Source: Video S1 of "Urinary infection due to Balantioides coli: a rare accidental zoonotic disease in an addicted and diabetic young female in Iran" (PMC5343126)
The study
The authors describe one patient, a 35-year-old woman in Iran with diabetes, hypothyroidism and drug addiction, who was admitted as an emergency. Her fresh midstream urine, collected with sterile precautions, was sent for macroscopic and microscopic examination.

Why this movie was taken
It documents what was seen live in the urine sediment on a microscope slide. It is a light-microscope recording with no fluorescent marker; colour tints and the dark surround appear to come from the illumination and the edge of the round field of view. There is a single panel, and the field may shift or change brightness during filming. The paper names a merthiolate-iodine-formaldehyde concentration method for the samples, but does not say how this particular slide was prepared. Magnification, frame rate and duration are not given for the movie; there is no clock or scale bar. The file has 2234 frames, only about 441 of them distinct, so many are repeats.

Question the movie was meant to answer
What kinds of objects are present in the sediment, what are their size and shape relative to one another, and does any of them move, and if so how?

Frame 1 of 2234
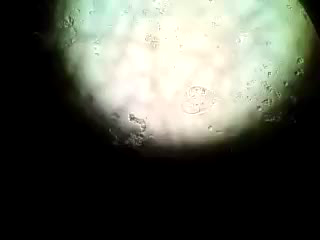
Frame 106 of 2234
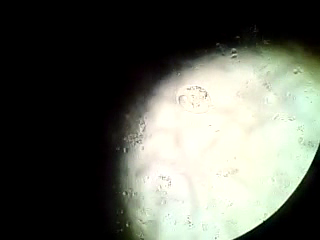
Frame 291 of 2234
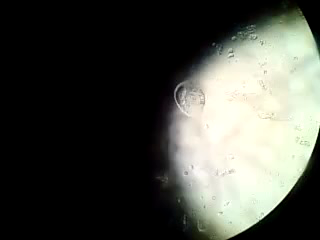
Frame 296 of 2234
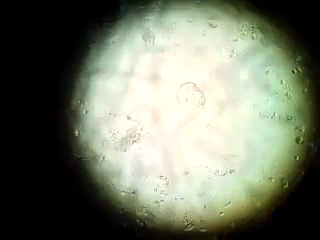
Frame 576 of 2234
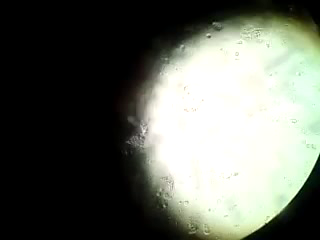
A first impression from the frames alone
A living ciliate-like cell turns a little more than once round in the slide plane, always clockwise, without swimming away. Seen: the outline, granule cap, clear compartment (while present) and polar fringe turn together, about 390 degrees in all, while the neighbouring clumps stay put. Known: free ciliates usually swim forward while rolling about their long axis, and Balantidium trophozoites in urine are described as swimming rapidly. Steady one-way turning about an axis perpendicular to the slide is a different movement. Inference: beating cilia on a cell that is stuck, squeezed under the coverslip or weakened would give torque without travel. A living, self-turning cell this large in urine sediment is itself unusual.

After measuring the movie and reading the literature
Urine-sediment ciliate pivots clockwise once without leaving
One large living ciliate filmed in a urine sample turns a little more than once clockwise on the spot, in two bursts with long pauses, while everything around it stays still; why it pivots, and whether it really is the reported gut parasite, cannot be settled from this one movie.

What could not be tested comes first. There is one cell in one movie, with no clock, no stain, no sequence, and no fixed or freed cell for comparison. Cause and species identity are therefore inferred.

The turning itself is seen. Following the internal pattern of the single large ciliate gives 417 degrees clockwise, or about 380 if a slow shift of the outline against the pattern is allowed for. Turned back by that amount, the granule cap, clear compartment and fringe nearly coincide, so the same face stays up. The surrounding field gives 0 degrees in every frame tested, by a test that recovers imposed rotations of 12, 30 and 90 degrees. A tracker on the clump alone drifted, and was discarded as unreliable. The cell wanders at most about 0.6 body length. The turn is not steady: two bursts are six or seven times faster than the long near-pauses. Glare hides the cell over most of frames 1100-1317.

The first reader proposed a ciliate stuck, squeezed or weakened. Self-driven turning is well supported; stuck or weak is neither shown nor excluded. A surface-bound ciliate with uneven ciliature would do the same.

That leads to identity. The paper's Fig. 1 shows long separate membranelles on one edge and stiff isolated bristles at the other end, with no visible even coat of cilia. In the movie a large clear compartment, like the one labelled macronucleus in Fig. 1, is present in three of three block averages before frame 853 and absent from two of two after 870, while the granules stay put. That suits a contractile vacuole and not a nucleus. Size and layout resemble Euplotes-like crawlers. I put a free-living spirotrich at about 0.65.

Several results weaken this. An automatic template could not time the emptying. A fringe profile did not prove one-sidedness, since a second peak lies at the opposite pole. Opposite bristles are clear in only about two of fifteen frames. Balantioides has contractile vacuoles too, and repeat samples were reported positive. Fig. 1 may show a different cell.

The source already reports 'rotary, boring motion', but also rapid movement across the slide, which this movie does not show. Axis, one-way direction and lack of travel are the only additions. A later review accepts the case as balantidiasis; another urinary report describes rapid spiral movement. I found no correction in open papers.

The observation is real, partly reported and ordinary for a ciliate on glass. Its modest value is as a reason to re-examine the identification, not as proof against it.

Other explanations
1) Balantioides trophozoite stuck, squeezed or weakened, torque without travel (the reader's): about 0.3. For: authors' diagnosis, repeat positives, little travel. Against: Fig. 1 ciliature; bursts and pauses, though a weakened cell could also be intermittent. A trapped spirotrich is also possible. 2) Flow or stage/camera rotation: below 0.03; field rotation 0 deg. 3) Rolling about the long axis: below 0.03; the same face stays up, although a modest tilt is likely because the outline shifts about 30 deg against the pattern. 4) Splice or repeats: below 0.05; all but two sampled frame-to-frame differences are real changes. The view is lost at 1100-1317, but the same debris and cell angle return. 5) The clear compartment went out of focus or tilted away rather than emptied: about 0.15; the granule cap keeps its place, but frame-by-frame timing failed.

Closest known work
Nearest: PMC5343126 (source, opened in full): same organism and movie, 'rotary, boring motion'. Left as new: in-plane axis, single clockwise direction, about 417 deg, two bursts, no travel. Others, opened in passages: PMC10350665, urinary 'B. coli' swimming rapidly, 200 x 50 um; lists this case as balantidiasis, names only Paramecium as look-alike, warns of faecal contamination. PMC7254769, urinary trophozoites with 'rapid spiral movement'. PMC9109319, Euplotes (40-50 x 25-35 um species: cirri, 7 um posterior vacuole pulsing about every 35 s, crawling and jerking); general build alike, pivoting not described. PMC13029221 and PMC5102374, other Euplotes, cirri and vacuole. PMC8639589, hypotrich, rapid crawling. PMC12053360, one-flagellum Chlamydomonas under a coverslip rotating mostly one way (44 of 46): same principle, other organism. Not readable: PMC2570149, the Balantidium review.

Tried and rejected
Outline segmentation for long axis: ragged; kept only for rough size and rough cap angle. Clump-only drift registration: 75 frames, unreliable; clump-only rotation tracker drifted to -159 deg with jumps, contradicted by the whole-field test with a positive control and by the steady look of the debris. 'Steady' turning: rejected. Vacuole template: too weak to time emptying (23/49 and 2/148). Fringe-angle profile: inconclusive. Opposite-pole bristles as movie evidence: weak (about 2 of 15 frames). Searches for urinary ciliate misidentification or hypotrich pivoting: no direct hit.

